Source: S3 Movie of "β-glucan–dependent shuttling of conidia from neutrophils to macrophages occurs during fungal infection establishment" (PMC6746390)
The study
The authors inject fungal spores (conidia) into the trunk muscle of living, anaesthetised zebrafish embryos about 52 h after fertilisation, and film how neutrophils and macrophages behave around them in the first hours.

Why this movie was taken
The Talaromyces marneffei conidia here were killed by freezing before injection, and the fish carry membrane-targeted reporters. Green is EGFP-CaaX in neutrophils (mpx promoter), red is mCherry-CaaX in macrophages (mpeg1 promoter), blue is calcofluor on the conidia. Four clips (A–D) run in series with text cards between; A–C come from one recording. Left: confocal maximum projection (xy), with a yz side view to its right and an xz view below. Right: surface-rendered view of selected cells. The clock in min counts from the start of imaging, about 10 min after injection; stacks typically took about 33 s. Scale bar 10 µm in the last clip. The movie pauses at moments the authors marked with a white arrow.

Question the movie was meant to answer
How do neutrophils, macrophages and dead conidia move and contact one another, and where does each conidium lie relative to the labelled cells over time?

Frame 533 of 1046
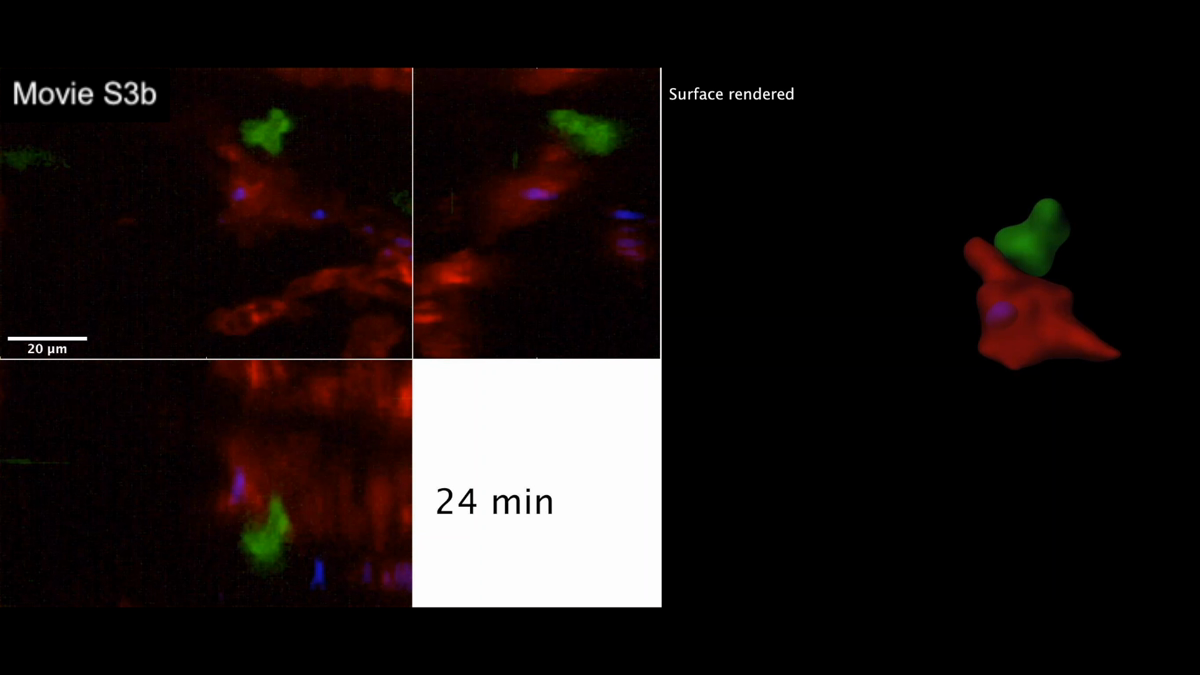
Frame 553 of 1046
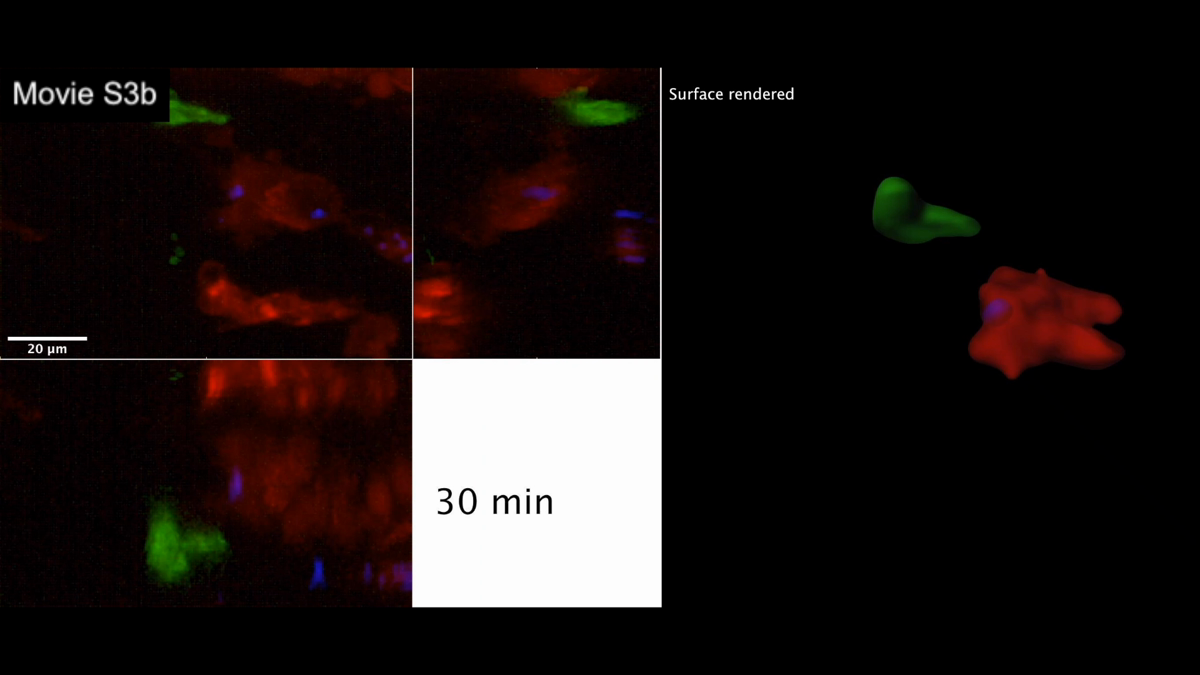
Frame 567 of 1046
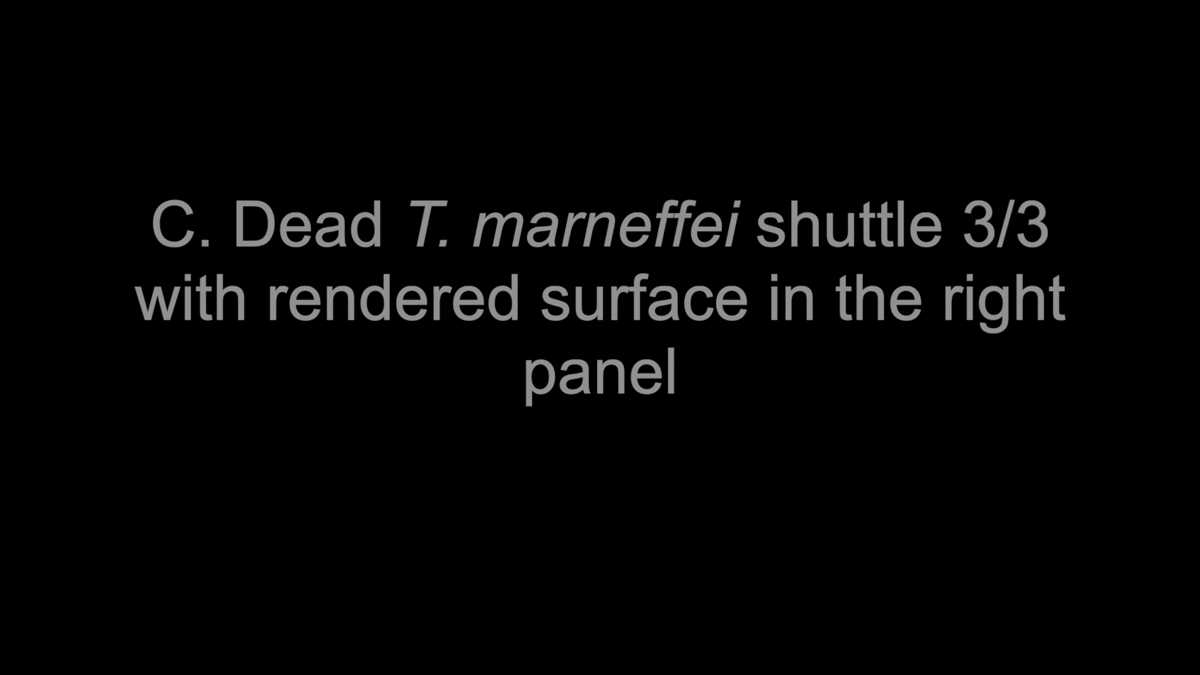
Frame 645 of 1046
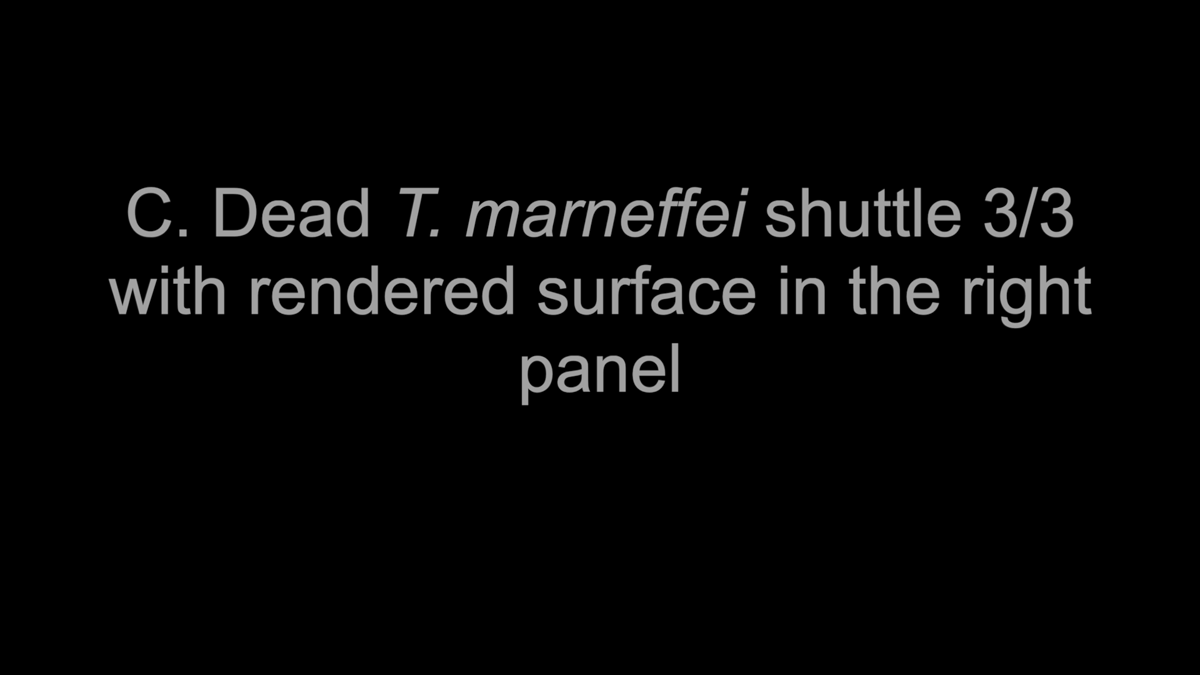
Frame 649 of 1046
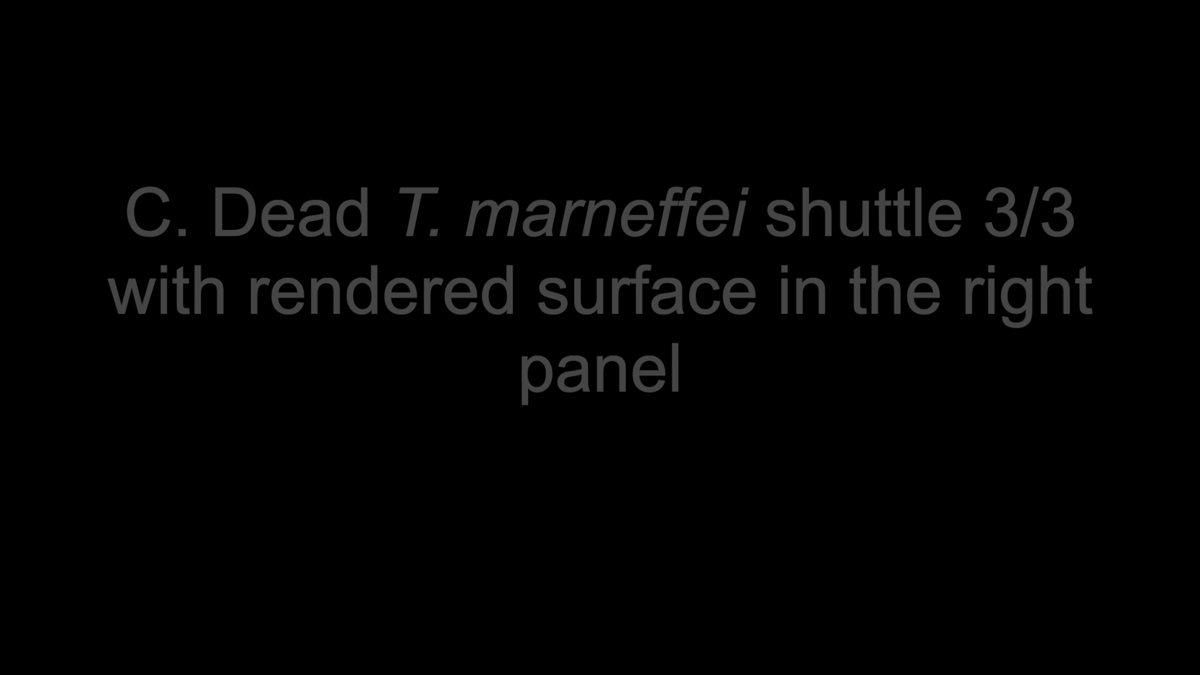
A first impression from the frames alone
The donor turns or curls around a nearly fixed spore as it lets go, using its own motility to pull free. Seen: in D the neutrophil crawls toward the macrophage and then turns back past its own spore, its centre moving about 17 µm while the spore shifts only 4-5 µm. In B and C the donor curls around the contact, then stays joined to the spore by a thin EGFP-CaaX strand. Inference: the macrophage may anchor the spore first, so that reversal of neutrophil polarity supplies the force that extracts it. Contact could also trigger the repolarisation. This would make release a tug between two cells rather than simple expulsion.

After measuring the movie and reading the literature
Spore-carrying neutrophils sometimes swing round before letting go
In two of four filmed hand-overs of dead fungal spores, the donor white blood cell clearly reversed around its spore before losing it, while the other two let go without reversing, so turning is not shown to pull the spore free.

The cause of release is untested: there is no force, actin or polarity readout, no fast imaging to order spore arrest against the turn, and my survey of ordinary turning was too noisy to set a chance rate. What follows is what can be seen.

The first reader saw the donor neutrophil turn about its spore and proposed that reversal extracts it. A reversal over 120° before green leaves the spore is present in 2 of 4 S3 clips. In D the donor centre moves 19 µm and turns 134° at 9-12 min while the spore moves 5 µm; green falls at 12-15 min, and the donor departs at 15-18 min. In C the donor reverses 146°, then returns onto the spore before leaving. In B the donor keeps its course, green on the spore falls from 84 to 15 by 12 min, and the sideways turn follows. This meets the first reader's own refuting condition. A releases without reversing, by eye and in Fig 3A. A-C are one recording.

In other movies, 2 of 4 followed shuttles turn while attached. S1D swings 142° past its spore, but about 6 min before release; S1A turns about 80°; S2F and S2B show no clear turn (angles by hand). In S2F green leaves the spore while the donor centre is almost still.

A second pattern is the spore riding behind the donor on approach: 3 of 3 measured S3 clips, S1D from a check, and A and S1A by eye, but not S2B or S2F. It is not cleanly behind at departure in B, C or D. In S7A one spore is left at a neutrophil's rear with no reversal and no macrophage taking it, so rear deposition needs neither.

I favour tail carriage and detachment, at about even odds. In D and S1A the freed spore moves toward the macrophage, which fits a recipient that pulls; this is inference.

The source paper reports tethers, slow approach and fast departure and suggests the uropod. Its Fig 4C has no direction, and its Fig 9 model moves the spore inside the donor toward the macrophage. Figs 1, 2 and 6 were not opened. Uropod donation to macrophages is known for antibody on B cells. What remains new is directional: in some shuttles, the body moves past a spore kept at the tail. A tug between two cells is not demonstrated.

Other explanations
1. Reversal supplies the extraction force (first reader), about 12%. For: D (turn, then green loss); S1D, where green falls 106 to 23 as the donor centre moves off, though its swing was about 6 min earlier. Against: A and B release without prior reversal; C reverses and comes back; in D green is lost while the donor centre moves only 3.7 µm; in S2F green falls 114 to 34 with the donor centre almost still, departure following.

2. Turning is ordinary neutrophil wandering, about 35% as the source of the turns. For: survey of 8 µm in/out paths gave 33% of 246 points over 60° and 23% over 120°. Against: few tracks, pooled points, donors not excluded, guessed scales for some clips, and one clip dominated by back-and-forth jitter; it cannot set a chance rate.

3. Contact triggers repolarisation, about 25%, compatible with the best explanation. Turns occur near the macrophage in C, D and S1A; no matched contacts without transfer were tracked.

4. Expulsion without pulling, about 15%. For: S2F; S7A. Against: strands; spore drawn to the macrophage in D and S1A.

5. Artefact, under 5% for D's turn: drift corrected, raw channels agree with the rendering. But xy projection hides z, centre shifts include shape change, and green bleeds into red, so macrophage contact before 12 min in D cannot be judged.

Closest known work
Nearest: PMC6746390 (source, opened): same events, tethers and uropod suggestion. Left as new: the direction of donor movement and the rear position of the spore on approach, in a handful of clips. 
PMC3022012 (opened): macrophages take antibody-bound membrane where the target B cell's uropod concentrates it, and blocking target polarity reduces transfer. Same idea that the tail is a donation site; differs in cell type, culture setting and cargo (no particle). 
PMC4786427 (opened): bacteria pass between live macrophages by a trogocytosis-linked route and both cells move off; no tail or turning in the passages read. 
Search abstracts only: PMC3808352 and PMC10431918 (neutrophil uropod retraction and detachment), PMC9786993 (retraction fibres), PMC6010348 (infection model).

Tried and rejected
Blue threshold missed spores inside green cells; replaced by local centroids. Automatic spore tracking in S1A locked onto a stationary blue mass and was discarded; read by eye. Turning survey too noisy to test chance. 'Nearly fixed spore' rejected for S1A and S2F, where it moves several µm with the donor. Red at the D spore before 12 min rejected as contact evidence because of green bleed-through. My first draft said no other clip turned over 120°; the a check positions give 142° in S1D, so that was corrected.

